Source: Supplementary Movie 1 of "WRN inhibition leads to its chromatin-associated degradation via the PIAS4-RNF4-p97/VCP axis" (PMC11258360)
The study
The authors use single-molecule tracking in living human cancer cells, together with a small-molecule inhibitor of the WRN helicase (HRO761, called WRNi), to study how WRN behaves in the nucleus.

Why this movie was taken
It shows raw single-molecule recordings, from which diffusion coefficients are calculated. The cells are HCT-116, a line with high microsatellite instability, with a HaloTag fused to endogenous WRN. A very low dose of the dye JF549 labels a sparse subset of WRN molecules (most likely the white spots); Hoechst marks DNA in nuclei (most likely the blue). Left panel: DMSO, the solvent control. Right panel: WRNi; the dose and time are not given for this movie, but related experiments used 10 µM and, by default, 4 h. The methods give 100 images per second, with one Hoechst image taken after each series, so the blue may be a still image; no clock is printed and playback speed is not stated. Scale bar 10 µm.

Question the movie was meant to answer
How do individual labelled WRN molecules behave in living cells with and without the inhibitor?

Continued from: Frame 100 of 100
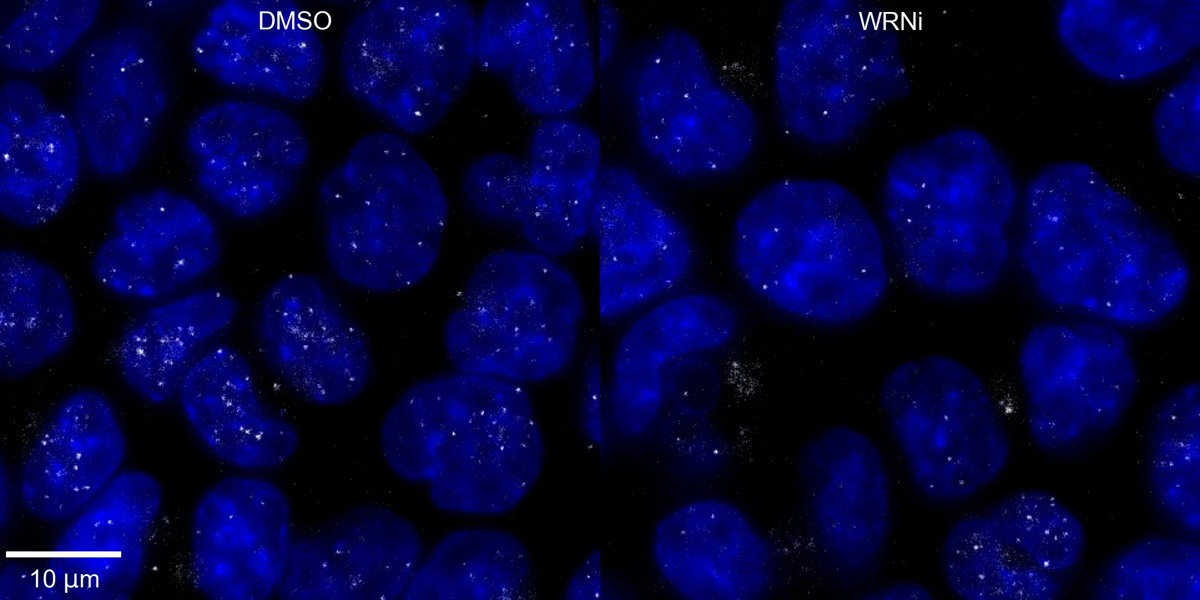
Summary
WRN helicase searches the nucleus by diffusing and binding chromatin. Mismatch-repair-deficient HCT-116 cells depend on it, as other work shows, to resolve expanded TA repeats (PMC7616858). If every acquired image is shown, the movie lasts about 1 s. From the first frames, labelled WRN forms puncta, probably slow or bound molecules, within haze that mobile or out-of-focus molecules could produce. Throughout, some puncta hold their positions while others appear, shift or vanish, in both conditions. Dense interior patches in several DMSO nuclei keep their places while individual puncta change, favouring repeated capture or confinement.

The largest change is a smooth loss of signal. DMSO nuclei fall to half in about 0.35 s and end near 18% of their start; treated nuclei fall to half in about 0.2 s and end near 9%, as do the clusters beside them. JF549 bleaching is the likeliest cause, with random flicker of single sites on top. Nuclear shape cannot be followed, because the Hoechst image is effectively still.

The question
The movie answers partly. Individual WRN molecules behave heterogeneously with and without inhibitor: from one image to the next about two fifths of puncta are matched within 0.2 µm, far above chance, in both conditions. A few fixed spots last hundreds of milliseconds. Inhibition therefore neither freezes all labelled WRN nor is needed for stable binding. The movie does not clearly show whether inhibition increases chromatin binding. Other work reports that HRO761 raises chromatin-bound WRN and then drives its degradation in MSI cells (PMC11078746). Here, early in the movie, puncta in treated nuclei recur at the same site after 100 ms somewhat more often than in DMSO nuclei (about 24% against 15% above chance). The ranges overlap, and the difference disappears when only the brightest puncta are counted. Nor do puncta hold a larger share of the signal in treated nuclei. Diffusion coefficients from many tracks are needed.

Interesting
First, hazy regions in some treated nuclei, including the round one, fade much faster than DMSO patches and much like the extranuclear clusters. They may be out-of-focus cytoplasmic material rather than WRN leaving a nuclear compartment. The DMSO patches show no preference for Hoechst-poor zones, so holding in nucleoli is not supported here, although other work finds WRN in nucleoli of most HCT-116 cells (PMC7801386). Confidence is moderate. A nucleolar marker, optical sectioning and imaging the same cells before and after inhibitor would test this.

Second, puncta in the most heavily labelled treated nucleus lie mostly around a Hoechst-poor wedge that contains as much haze as the surrounding nucleus. It narrows toward the nuclear margin, so it may be a cleft between lobes rather than a nucleolus. Confidence is low, from one nucleus. A nuclear-envelope marker, a nucleolar marker and a stack through the nucleus would decide.

Third, bright clusters lie beside several treated nuclei, with fewer, fainter ones in DMSO. They could be lysosomal dye, autofluorescence or WRN sent for disposal. That they are confined is fairly sure; a drug link is not. Untagged cells with dye, unstained cells, lysosomal and aggresome markers, and WRN antibody would separate these.

